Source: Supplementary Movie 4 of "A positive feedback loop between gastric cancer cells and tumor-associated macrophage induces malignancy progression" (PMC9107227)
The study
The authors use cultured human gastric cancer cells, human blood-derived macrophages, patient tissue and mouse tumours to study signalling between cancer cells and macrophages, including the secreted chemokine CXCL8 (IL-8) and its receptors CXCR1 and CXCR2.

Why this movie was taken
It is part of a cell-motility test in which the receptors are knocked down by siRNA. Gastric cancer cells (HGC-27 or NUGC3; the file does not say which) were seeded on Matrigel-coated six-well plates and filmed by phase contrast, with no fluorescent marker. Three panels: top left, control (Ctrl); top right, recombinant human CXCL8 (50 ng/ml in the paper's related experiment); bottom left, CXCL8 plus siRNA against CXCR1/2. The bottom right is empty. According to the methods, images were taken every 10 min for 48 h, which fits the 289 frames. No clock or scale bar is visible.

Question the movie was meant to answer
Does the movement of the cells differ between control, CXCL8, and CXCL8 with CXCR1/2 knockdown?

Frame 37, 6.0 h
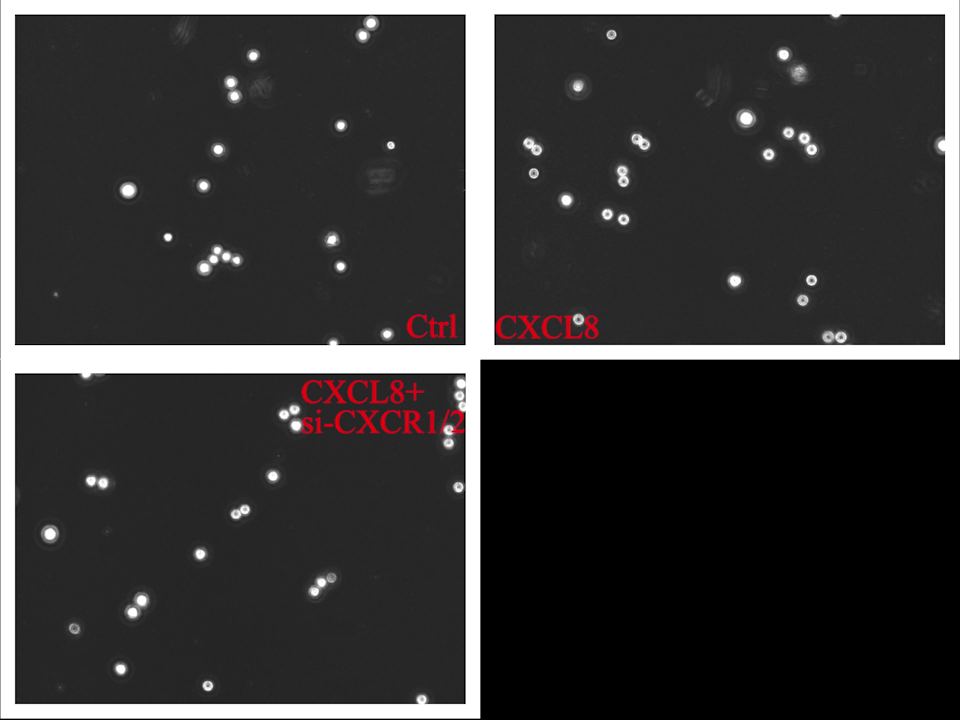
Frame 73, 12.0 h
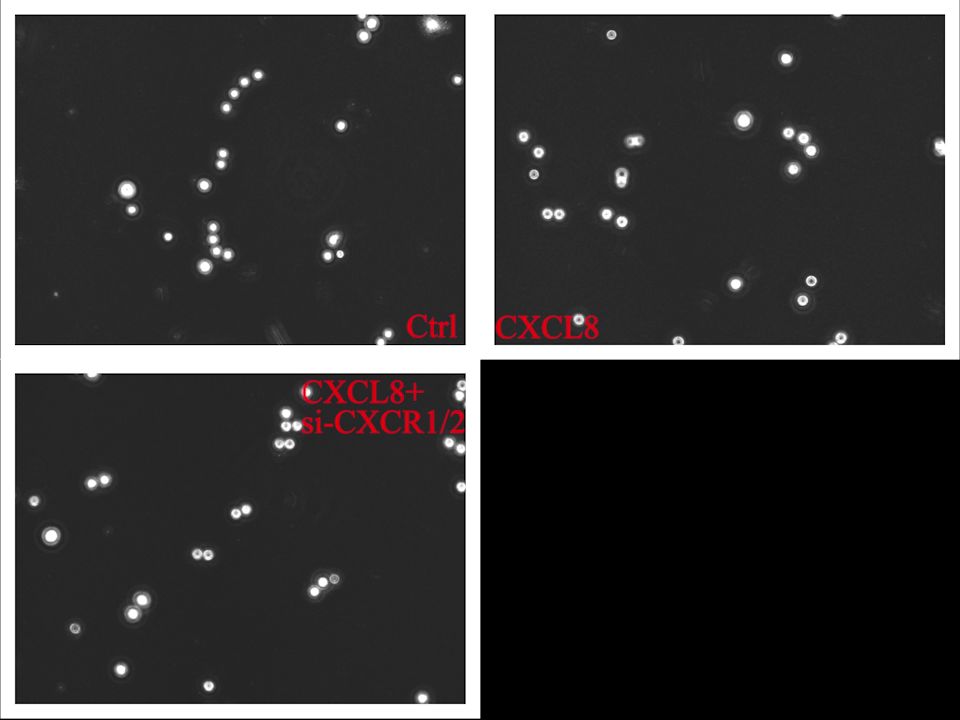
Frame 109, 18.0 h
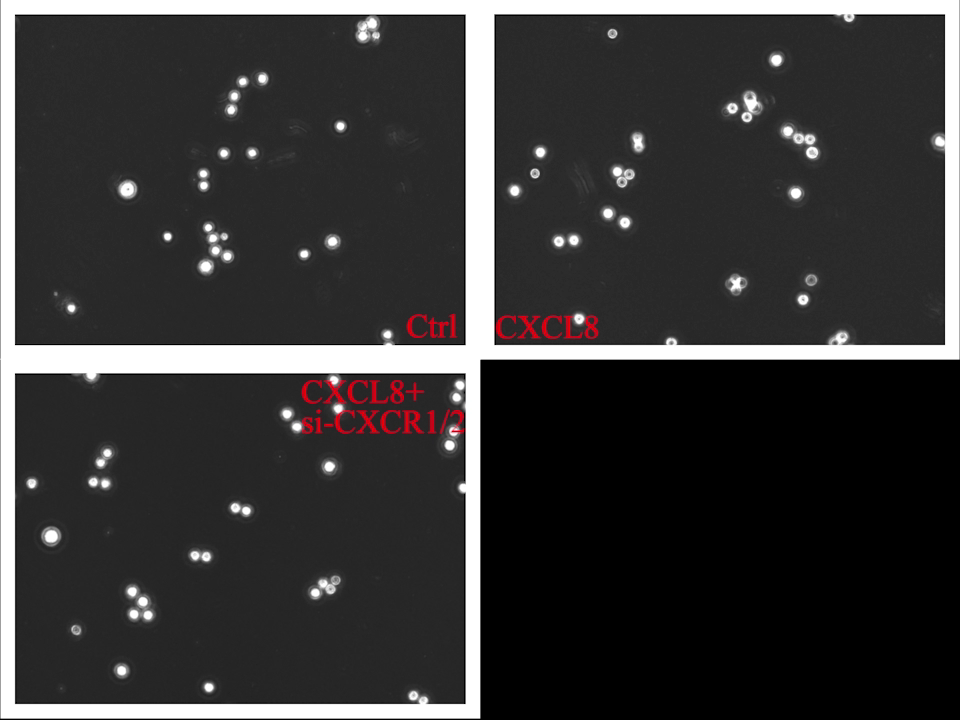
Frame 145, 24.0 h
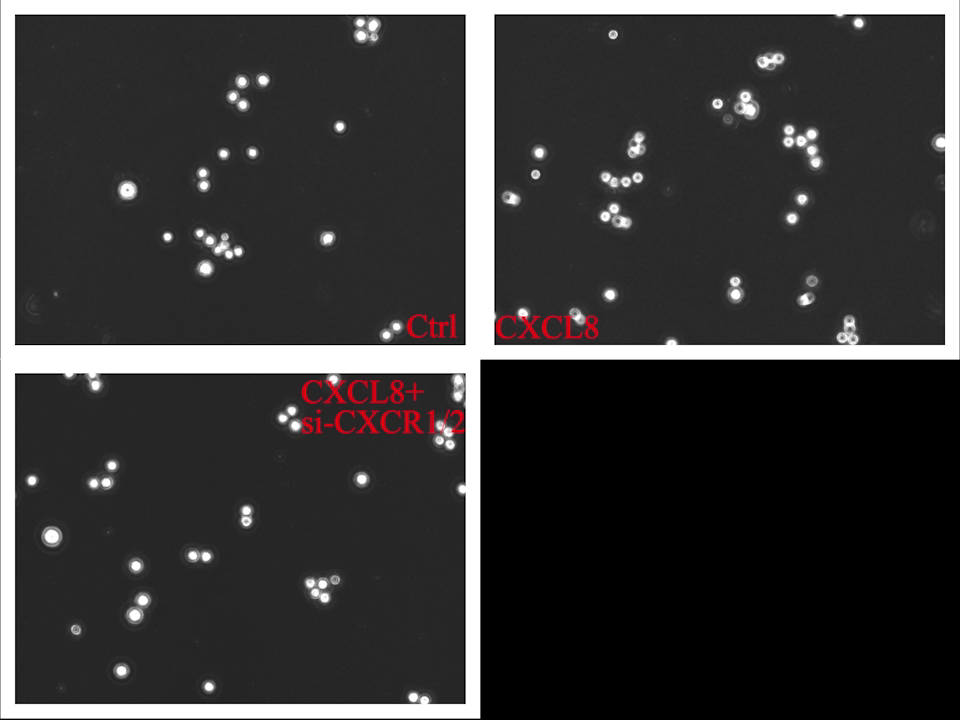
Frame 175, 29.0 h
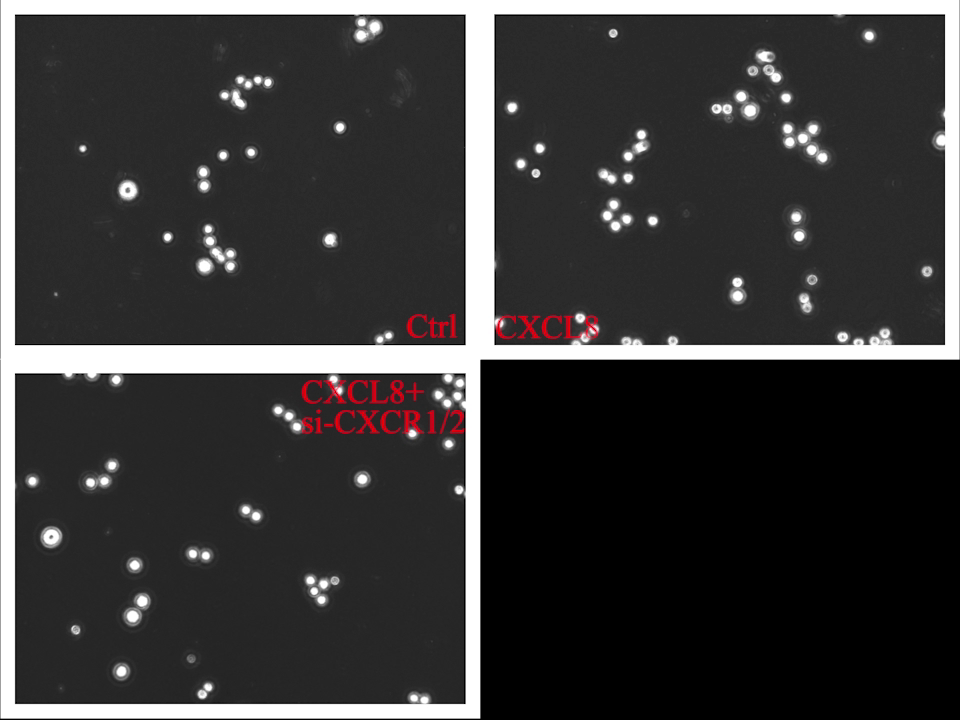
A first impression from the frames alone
One merged lineage bursts into several bodies, recombines, and bursts again about 21 h later. Frames: a touching pair becomes one larger round body near 4.3 h and stays single. It opens into four bodies at about 18 h, resolves to one large and one small body by 20.5 h, and is single again by 31.5 h. It becomes many-lobed at 39.3 h, condenses once more, and is a single elongated body at 48 h. Established: fused or cytokinesis-failed cells can carry extra centrosomes and divide multipolarly. Inference: a repeat after about 21 h fits a cell-cycle event better than terminal blebbing. The second burst shows at least as many lobes as the first, as expected if ploidy or pole number had grown. Vertical stacking at the first merger is not excluded.

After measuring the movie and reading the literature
Cancer cells merge, then split many ways
In films of gastric cancer cells on a soft gel, two touching cells became one lasting round body, which half a day later opened into four bodies, largely pulled itself back together and did so again 21.7 h later; similar sequences occur in cells given no CXCL8.

No nuclear, spindle or membrane marker exists in these films, so ploidy, spindle poles and true cytoplasmic joining are untested. What is seen is a change in the number and shape of cell bodies.

A dividing cell that fails to seal off from its sister can flow back into one cell with doubled nuclei and centrosomes; such cells often divide in three or more directions (established). The target behaves in that way. A touching pair becomes one round body at frames 27-28 and stays so for all 79 frames to 106. It enlarges, opens into four bodies at 107 (17.7 h), is two bodies by 120 and one at 187 (31.0 h). It enlarges again and breaks into at least six outlines at 237 (39.3 h), 21.7 h after the first burst.

The main rival is two stacked sisters dividing together. I tried to exclude it by area and could not: mergers gave single-to-pair ratios of 0.62-0.81, while doublets that only turned and re-opened gave 0.58-0.89. Compact area after the second burst was also smaller than before it. The argument therefore rests on persistence, recombination, repetition and other lineages.

Of seven lasting mergers followed to the next division, in six lineages and three movies, seven opened into three or more bodies; an eighth had not divided by the end. Five ordinary-sized cells in this movie first split into two. These cases were hand-picked from an imperfect list, so this is no rate. Three-body openings fit poorly with two synchronous normal divisions. In three lineages the rejoining bodies are visibly sisters, apart for about 2.8, 3.2 and 11 h. A giant cell in the target panel also burst twice. A suspected counterexample turned out to be a cell walking away.

Control lineages show the sequence, so CXCL8 is not required; effects on rate are unmeasured. Three NUGC3-looking movies were not scanned. I infer late cytokinesis failure more than fusion; entosis is not excluded. Growing pole number is the first reader's inference and remains untested.

The source paper uses the films for motility; Supplementary Fig. 2 and Figs 3 and 4 show tracks and distances, not this. The nearest paper, PMC6721694, already shows merged pairs dividing multipolarly in a line described as gastric, and PMC3741384 shows detached cells cycling through lobed stages. What remains new is the repeated sequence in these cells: a new case of a known kind. Practically, single-cell tracking here must handle merging cells.

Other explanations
Persistent vertical stack of two sisters, dividing synchronously: about 0.1. It would give four bodies, and the area test cannot exclude it. Against: 79 and 49 frames without re-opening, whereas the clearest reorienting doublet re-opened in about ten frames; three-body openings; four bodies collapsing to two and then one.
Entosis (one live cell inside another): about 0.07. A 10-20 min merger does not exclude it; no inner cell is resolved, but saturation could hide one.
Terminal blebbing: about 0.03. Growth and a second round argue against for burst 1; fate after burst 2 is unknown.
CXCL8 as requirement: excluded for the phenomenon by two Ctrl lineages in another movie and a Ctrl burst with re-absorption in this movie. Whether CXCL8 alters the rate was not measured.
Growing ploidy or pole number: untested; lobe counts are not pole counts.

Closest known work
Nearest, PMC6721694 (opened, passages): live imaging of MGC-803 (described there as gastric) and MCF-7. Unheated pairs fuse at about 0.2% and 0.4%; of fused control cells 70.6% (MGC-803) and 90.9% (MCF-7) divide multipolarly; cytokinesis failure is also a route. Same: merger then multipolar division. Left as new: the repeated burst-recombine-burst lineage in HGC-27-like cells on Matrigel without heat; not seen in the passages read.
PMC3741384 (opened, passages): detached fibroblast-like cells cycle without finishing cytokinesis, forming 2-, 4-, 8-lobed bodies that fold together between mitoses; some become binucleate. Different cells and culture, lobes first arranged linearly.
PMC9957731 (opened, passages): polyploid giant ovarian cancer cells, multipolar endomitosis and refusion over repeated rounds.
Abstracts only: PMC6702736 (abscission failure and furrow regression in detached cells), PMC4891019 (cytokinesis regression then multipolar mitosis), PMC3208627 (multipolar mitosis of tetraploid cells depends on p53).

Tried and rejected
First scan returned no output and first area script lost the target; both redone. The automatic merge list contains many separations, reorientations and label overlaps, so no rates were taken. The area test was meant to exclude stacking; extra controls showed that it cannot. A suspected counterexample at (538,150), pair then single then two-way split, proved to be a partner walking away at frames 4-5, not a merger. CXCL8 dependence was dropped after Ctrl repeats.

